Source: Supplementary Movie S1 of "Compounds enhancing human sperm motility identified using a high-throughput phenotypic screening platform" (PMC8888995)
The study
The authors use an automated imaging platform to test about 17 000 compounds on live human sperm. Sperm from healthy donors are prepared by density gradient, pooled (three to five donors), kept under non-capacitating conditions at 37°C, and put in 384-well plates with compound or the vehicle DMSO for at least 10 min before time-lapse imaging. Software tracks each sperm and measures its movement, including curvilinear velocity (VCL).

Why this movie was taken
It shows example wells from the screen. Left panel: DMSO, the vehicle control. Right panel: linsitinib, annotated as a selective inhibitor of IGF-1R and the insulin receptor; its concentration here is not stated (the primary screen used 6.25 µM). Sperm are unlabelled, seen as small dark marks on grey. Coloured lines are computed tracks, coloured by class: IM, immotile (purple); NPM, non-progressively motile (blue); PM, progressively motile (green). The printed clock runs from 0 to 0.484 s over 23 frames, about 0.022 s apart. No scale bar is given.

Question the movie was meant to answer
How do sperm tracks and their motility classes compare between linsitinib and DMSO?

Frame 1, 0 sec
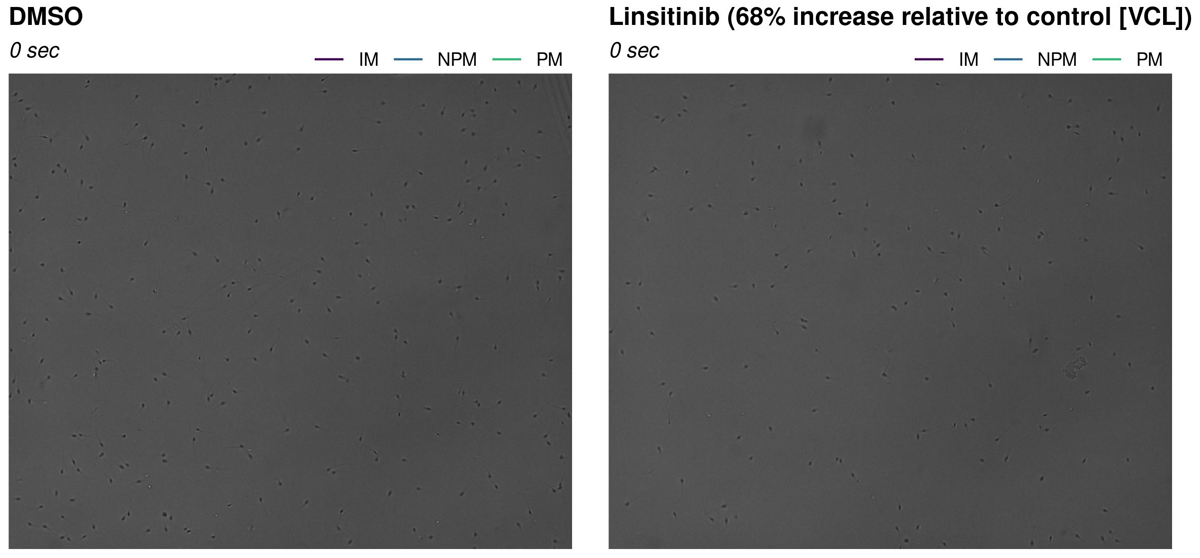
Each well holds live human sperm, single cells built to carry a compact nucleus. A flagellum drives each one: axonemal dyneins burn ATP, supplied by glycolysis along the tail and by midpiece mitochondria, to slide microtubule doublets and send bends down the tail. Each beat also swings the head sideways, so VCL, the speed along the head's actual point-to-point path, reflects flagellar vigour as well as forward travel. From other work, cAMP/PKA signalling and calcium entry through CatSper tune the beat. Under these non-capacitating conditions, that signalling should be mostly at a basal level, leaving room for a stimulant to act.

Mature sperm are essentially transcriptionally silent, so linsitinib, after an exposure of at least ten minutes, probably acts on existing proteins. Whether that means IGF-1R/insulin receptor inhibition or an off-target effect, tracks cannot tell. The panel title gives the outcome, a 68% rise in VCL.

In this first frame the sperm are mostly single and dispersed, with a few close pairs but no large clumps. Heads point in many directions and some show a faint tail, so no common heading is evident. The DMSO field holds more cells, so class proportions will be fairer than counts. No tracks exist yet, and a still frame cannot separate swimming from immotile sperm.

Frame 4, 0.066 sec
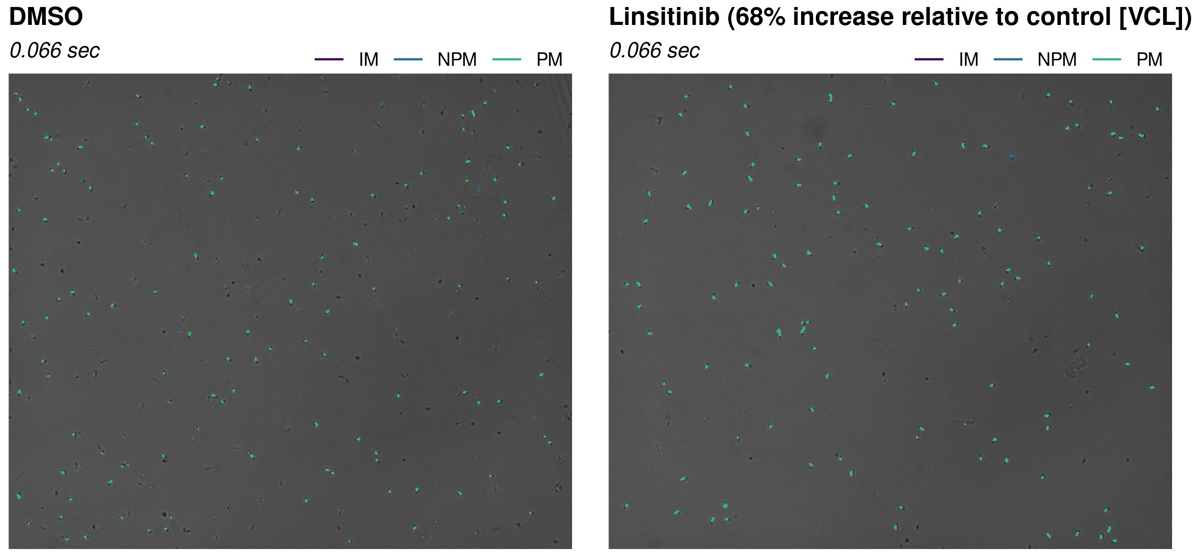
Most sperm in the linsitinib well are already swimming. After 66 ms, about 85% of its tracked cells are classed as progressive, with fewer than ten NPM and about a dozen immotile. The DMSO well shows nearly the same number of progressive cells, but more than 80 NPM cells lie among them. Its immotile share is only slightly larger, about one in nine, so the main difference is how many weak swimmers each well holds.

Human sperm typically beat at roughly 10–20 Hz, so this interval covers only about one beat. Each short path therefore mixes forward thrust with the head's sideways swing. Many linsitinib paths are already longer, and some bend, which suggests more head movement per beat, faster beating, or both; at 22 ms sampling the tracks cannot separate these. The paths point in many directions, which favours self-propulsion over bulk flow.

The class labels probably come from each cell's full track, since 66 ms is too short to establish progression. They should not be read as cells switching on now: the drug was added at least ten minutes earlier.

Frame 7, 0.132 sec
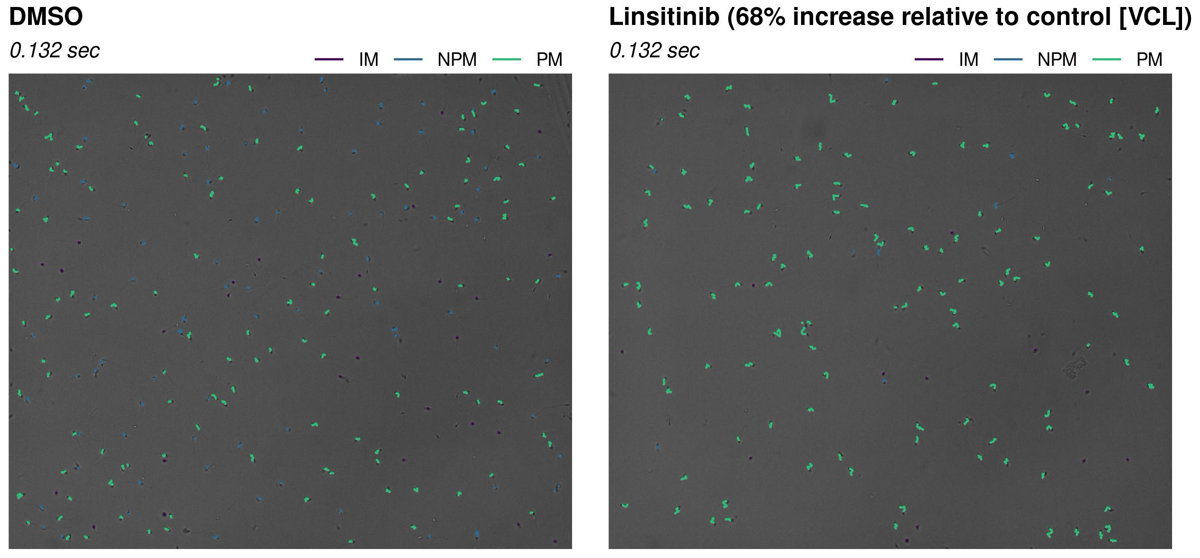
Linsitinib-treated sperm now swing their heads clearly from side to side and gain ground as they do so. Over about one to three beats at typical human rates, many of their paths have gone from short dashes to hooks and zigzags, as expected when each flagellar bend swings the head across the line of travel. One cell's path nearly closes on itself and another turns sharply, while a few stay fairly straight. Compared with progressive DMSO sperm, treated progressive cells have travelled about a third more path but gained about half again as much net distance. The extra flagellar work is therefore going into thrust as well as head swing. Raised calcium, cAMP signalling or ATP supply could each underlie this, and it is too short to call hyperactivation.

DMSO sperm mostly trace smaller paths. Many heads that had little visible track now carry short NPM ones, so some of those cells were moving weakly rather than immotile. NPM cells remain scarce with linsitinib, and an immotile one stays put among moving neighbours, further evidence against bulk flow.

I see no clear class switching, consistent with labels assigned from whole tracks.

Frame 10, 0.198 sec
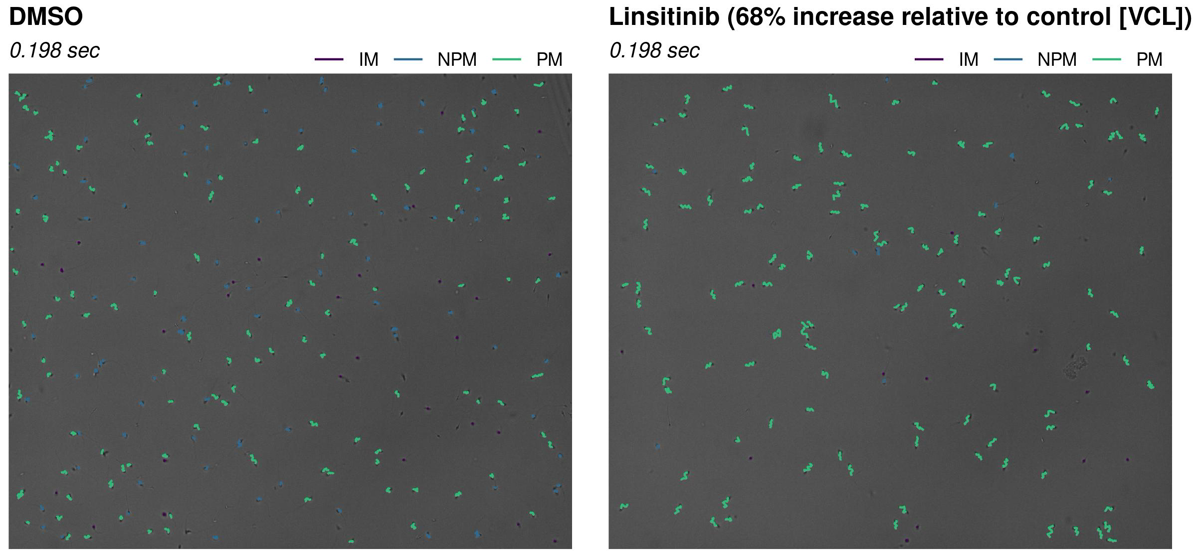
Most linsitinib-treated sperm now swim forward while swinging their heads from side to side. Hooks have lengthened into repeated zigzags, many holding a fairly steady axis, so successive beats add net progress as well as lateral motion. A straight axis does not prove a symmetric beat: sperm that roll about their long axis can turn an asymmetric beat into a straight average path, as shown in mouse sperm (PMC4354980) and in simulations (PMC11809349). Flagellar symmetry therefore stays open here. A few tracks stay folded and compact, including the one that nearly closed on itself, so the response varies between cells. In other work, hyperactivated sperm often show such thrashing or circling, but these few beats cannot establish it. At about 45 frames per second, each beat is sampled only a few times, so zigzag spacing cannot give a reliable beat frequency.

DMSO progressive sperm also advance, generally with shorter, somewhat narrower paths, while NPM cells jitter locally, their flagella probably active but yielding little thrust. One immotile linsitinib cell stays put between two moving neighbours.

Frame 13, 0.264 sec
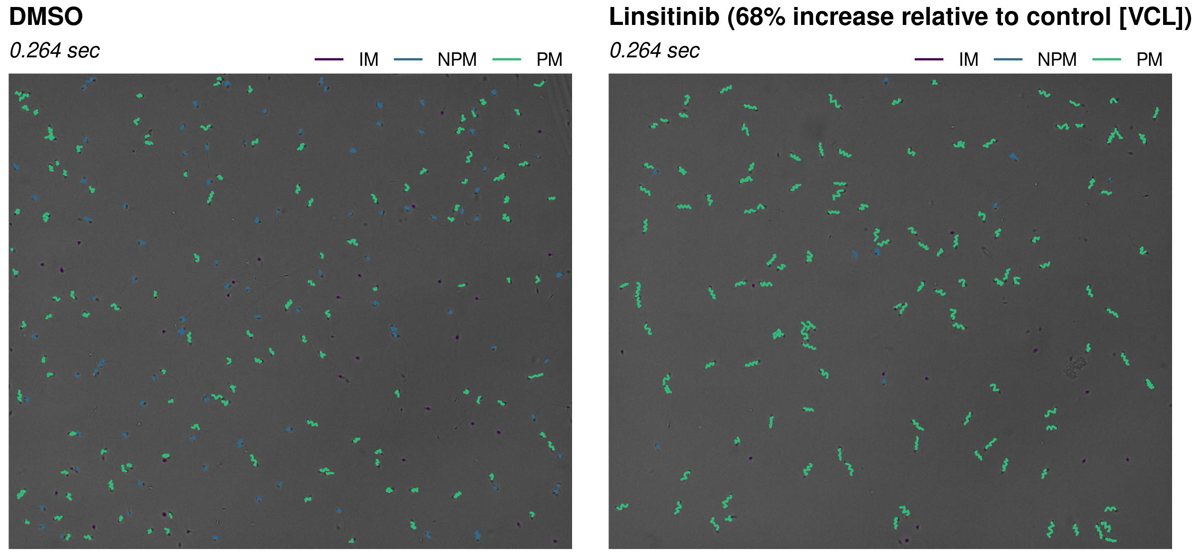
Linsitinib-treated sperm are keeping up a steady, vigorous beat rather than passing through a brief burst. At this scale viscosity stops a sperm almost instantly once its flagellum stops pushing, so each added zigzag needs fresh dynein work and ATP. Most progressive cells have added another swing or so along their existing axis, and their typical net distance is now over one and a half times that of DMSO progressive sperm. The compact track still folds over itself, so that cell keeps moving its head while gaining little distance: high VCL need not mean efficient travel.

DMSO progressive sperm also extend their paths, but mostly by smaller steps, and NPM cells in both wells stay local. Classes look unchanged.

In other work, IGF-1 is reported to increase sperm motility (PMC11122040), and a compound survey lists two other IGF-1R inhibitors as blocking hyperactivation, while listing linsitinib as a motility enhancer (PMC10878532). Blocking this receptor would therefore not obviously stimulate swimming. An off-target action is plausible, though these tracks cannot test it.

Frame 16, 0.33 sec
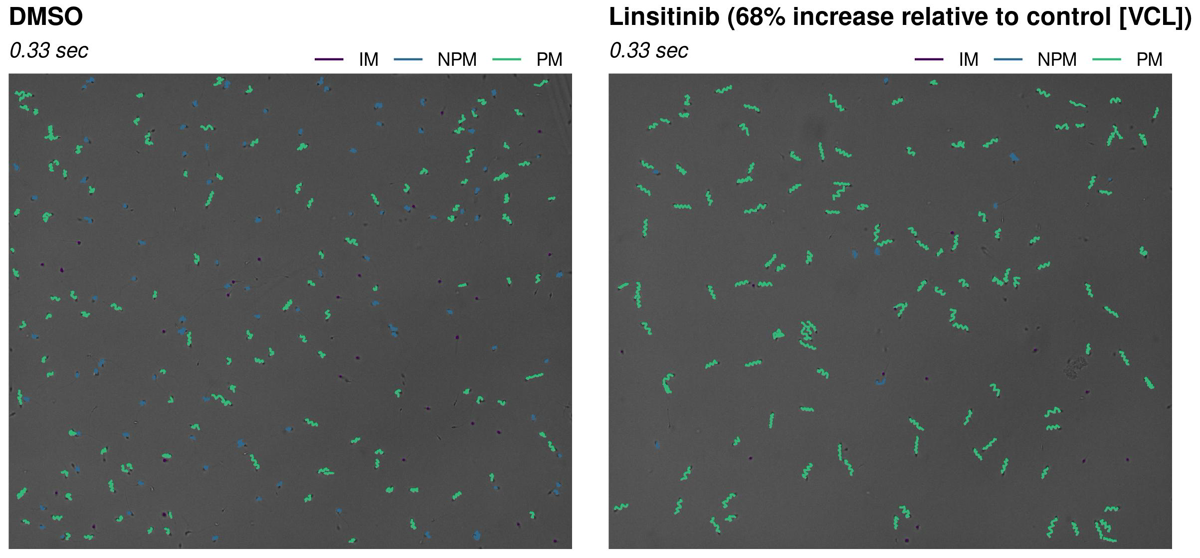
Linsitinib-treated sperm are still beating steadily: most progressive cells have added about one more swing along the same axis, with no sign of slowing. The compact path remains folded in place, so that cell keeps spending ATP on head movement with little net travel.

A few DMSO sperm, too, now trace long, regular zigzags much like those in the treated well. The machinery for this kind of swimming is therefore already available without the drug, and linsitinib probably brings more cells toward the vigorous end of the normal range rather than creating a new beat.

NPM cells are mostly filling in small local patches. Their heads move, but thrust is weak, misdirected or perhaps opposed by sticking. One NPM cell in the treated well breaks this pattern: after hovering beside an immotile sperm, its head suddenly sweeps away in a curve, perhaps a tethered cell swinging or a stalled flagellum restarting.

The scarcity of NPM cells with linsitinib could mean that weak swimmers were pushed into the progressive class. However, both fields hold about the same number of progressive cells, and the DMSO field's extra cells are nearly all NPM or immotile, so a difference between the two wells remains possible. Immotile cells still stay put.

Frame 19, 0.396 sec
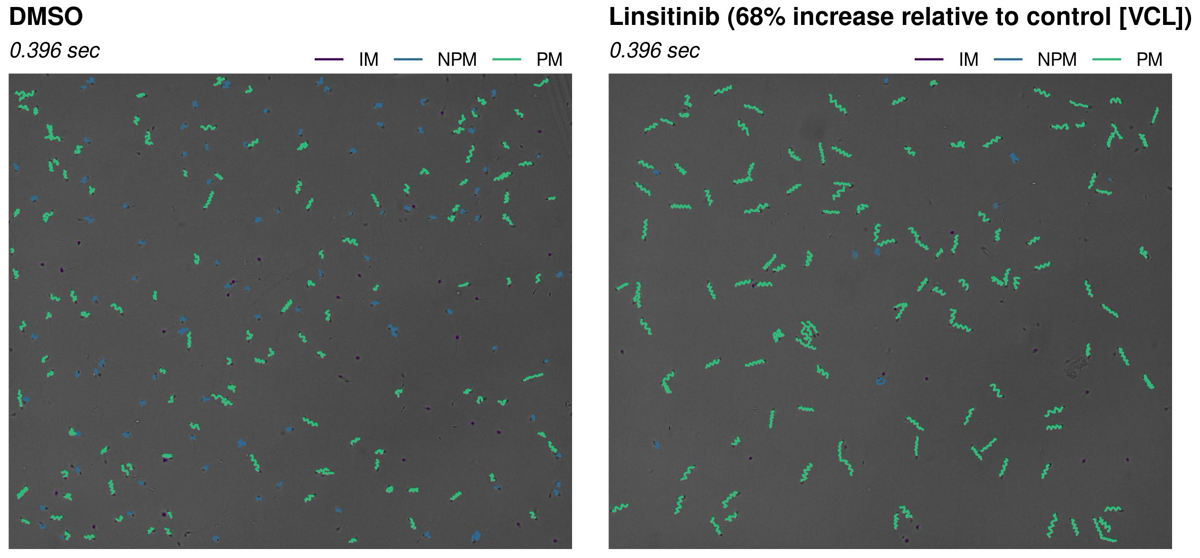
Linsitinib-treated sperm hold their course and beat, adding about one more swing to zigzags that mostly keep their axis. After roughly 0.4 s, perhaps four to eight beats at typical human rates, the progressive cells show neither fading nor a general switch to thrashing, so a sustained rise in flagellar output fits better than a transient response or hyperactivation.

Four treated sperm overlap at one spot beside the compact path. Three travel almost parallel and the fourth comes from the other side, crossing their front in nearly the opposite direction. They are crossing or swimming close together rather than being carried as one stuck clump, though brief contact cannot be excluded.

DMSO progressive sperm still add mostly shorter steps, and most NPM cells rework the same small patches. The exception is the treated NPM cell beside the immotile sperm, which has closed its sweep into a small loop. The treated well differs in two ways: fewer weak swimmers, and longer paths among progressive cells. Both raise mean VCL, but the second counts for more: treated progressive cells have covered over a third more path, whereas having fewer weak swimmers would alone raise the mean by only about 15%.

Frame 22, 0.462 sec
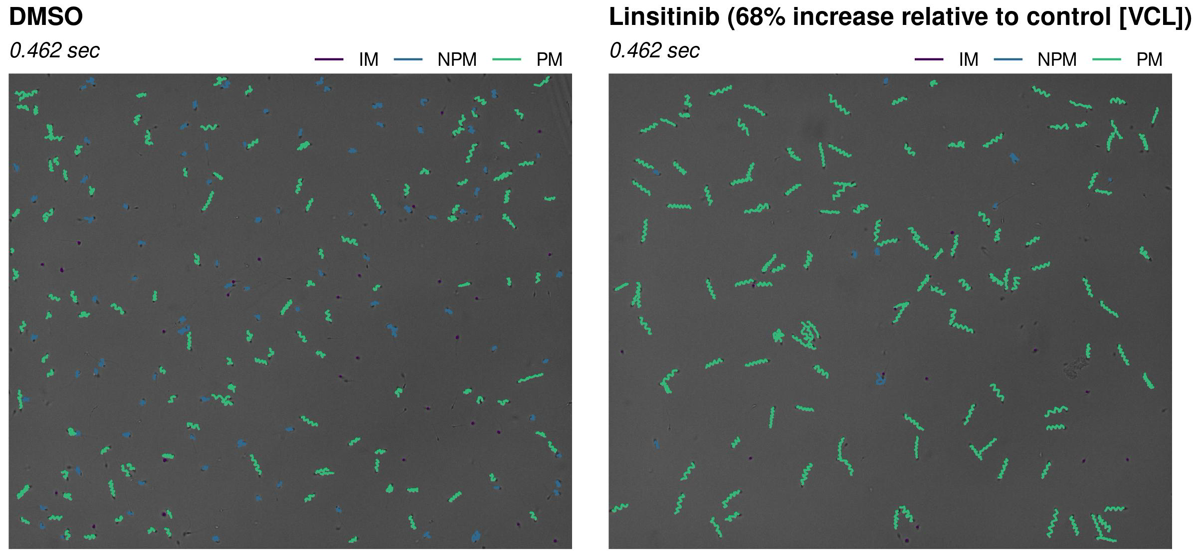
Linsitinib-treated sperm are still beating at the same vigour, adding about one more swing to most zigzags without a visible change of course. The machinery behind this output, dynein activity and its ATP supply, therefore looks to be at a steady level, probably set during the earlier drug exposure.

The overlapping sperm beside the compact path are separating along their own headings: three carry on nearly side by side, while the fourth has passed across them and moved off the other way. Each advances at a speed usual for this well, so crossing explains the tangle better than cells stuck together and turning.

The compact cell is classed as progressive despite covering little ground, its head making large jumps that keep changing direction. In an earlier description of this platform, PM required both a minimum average-path speed and high straightness (PMC7046468). If the same rule applies here, this cell is an odd fit, and a star-like path is a poor example of progression.

The treated NPM cell that looped has brought its head back beside the immotile sperm, which suggests, without proving, that it is tethered there. DMSO sperm keep their mix: mostly shorter progressive paths, many NPM cells jittering in place, and still heads. The contrast between wells is unchanged.

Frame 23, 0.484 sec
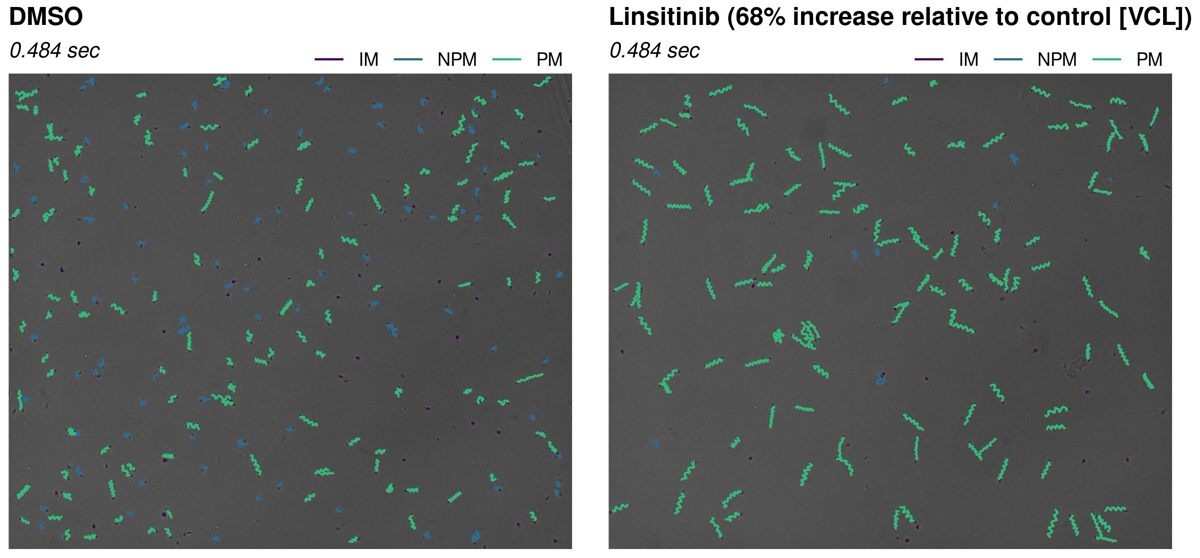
Linsitinib-treated sperm simply continue the same beat: 22 ms is only a fraction of a typical cycle, so most zigzags gain a small step at most, with no change in course or class.

Treated progressive cells are not uniform. Some trace wide, open waves and others narrow, tight ones, so flagellar amplitude, frequency or head rolling probably differs between cells, perhaps partly because donors were pooled. NPM cells persist too: one with a visible, extended tail barely moves its head, and another has traced a small loop beside an immotile cell. Stimulation is therefore not universal; such cells may be tethered, damaged or short of ATP.

Overall, about 85% of tracked linsitinib cells are progressive against about half with DMSO, while immotile cells are a similar minority in both, roughly one in ten. Treated progressive cells end with about 1.4 times the path and 1.6 times the net distance of DMSO ones, but their zigzags are hardly wider. That fits sustained flagellar stimulation with more forward gain, but half a second in one well each cannot identify the target, show how long it lasts, or establish hyperactivation.

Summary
Each sperm swims by sliding axonemal microtubules with ATP-burning dynein. Every bend pushes the cell forward and swings its head sideways, so VCL records both. At 0 s the wells show scattered single cells without tracks. By 0.132 s most linsitinib-treated cells trace hooks and short zigzags, while many DMSO cells have moved less. By 0.264 s most treated paths are repeated zigzags along a steady axis, and they lengthen through 0.396 and 0.484 s without fading. Because a sperm stops almost at once when its tail stops, this growth needs continuous dynein work. DMSO progressive cells mostly take smaller steps, NPM cells rework small patches, and immotile cells stay put. One treated NPM cell is an exception, suddenly sweeping a small loop from about 0.29 s before its head returns beside an immotile neighbour. No cell visibly changes class; the labels probably describe whole tracks. The drug had acted for at least ten minutes, so the movie samples an established state, not its onset. Sustained flagellar stimulation fits best; cAMP, calcium or ATP supply could underlie it, but none was measured.

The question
About 85% of tracked linsitinib cells are progressive, 7% NPM and 9% immotile, against about 50%, 38% and 12% with DMSO. The class difference is therefore mainly in NPM cells. Treated progressive cells cover about 1.4 times the path and 1.6 times the net distance of DMSO ones, though their zigzags are hardly wider and a few DMSO cells match them. Across all classes, mean VCL from the visible tracks is roughly 55–60% higher, near the 68% in the title; most of that comes from faster progressive cells and less from having fewer weak swimmers. The class difference is clear by 0.132 s; path length and shape compare best from 0.264 to 0.484 s.

The movie answers the visual comparison clearly for these wells, but the drug effect only partly. There is one chosen well each, cell density differs, and there is no scale bar. Target, duration and hyperactivation remain untested.

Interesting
1. Treated progressive cells gain proportionally more net distance than path, so the drug seems to improve forward gain as well as head movement. Their straight axes do not show that the beat is symmetric, because rolling can straighten the path of an asymmetric beat (PMC11809349). I am fairly sure of the gain, less of its cause, since each beat spans only a few frames. High-speed flagellar imaging of separate donors, with calcium and cAMP measurements, would help.

2. One treated cell traces a compact star, its head making large jumps with little net travel, while most neighbours swim straight. In other work linsitinib raised hyperactive motility without reducing viability (PMC10878532), so this could be an early hyperactivated-like cell, or merely a tethered or unusual one. Confidence is low with a single cell here. Longer imaging under capacitating and non-capacitating conditions would test it.

3. NPM cells are scarce with linsitinib, yet both fields hold about 115 progressive cells, and the denser DMSO field's extra cells are nearly all NPM or immotile. The drug may recruit weak swimmers into a normal vigorous state, with immotile cells little affected, or the wells may have started with different mixtures. Confidence is moderate at best. Tracking the same cells before and after addition would test recruitment.

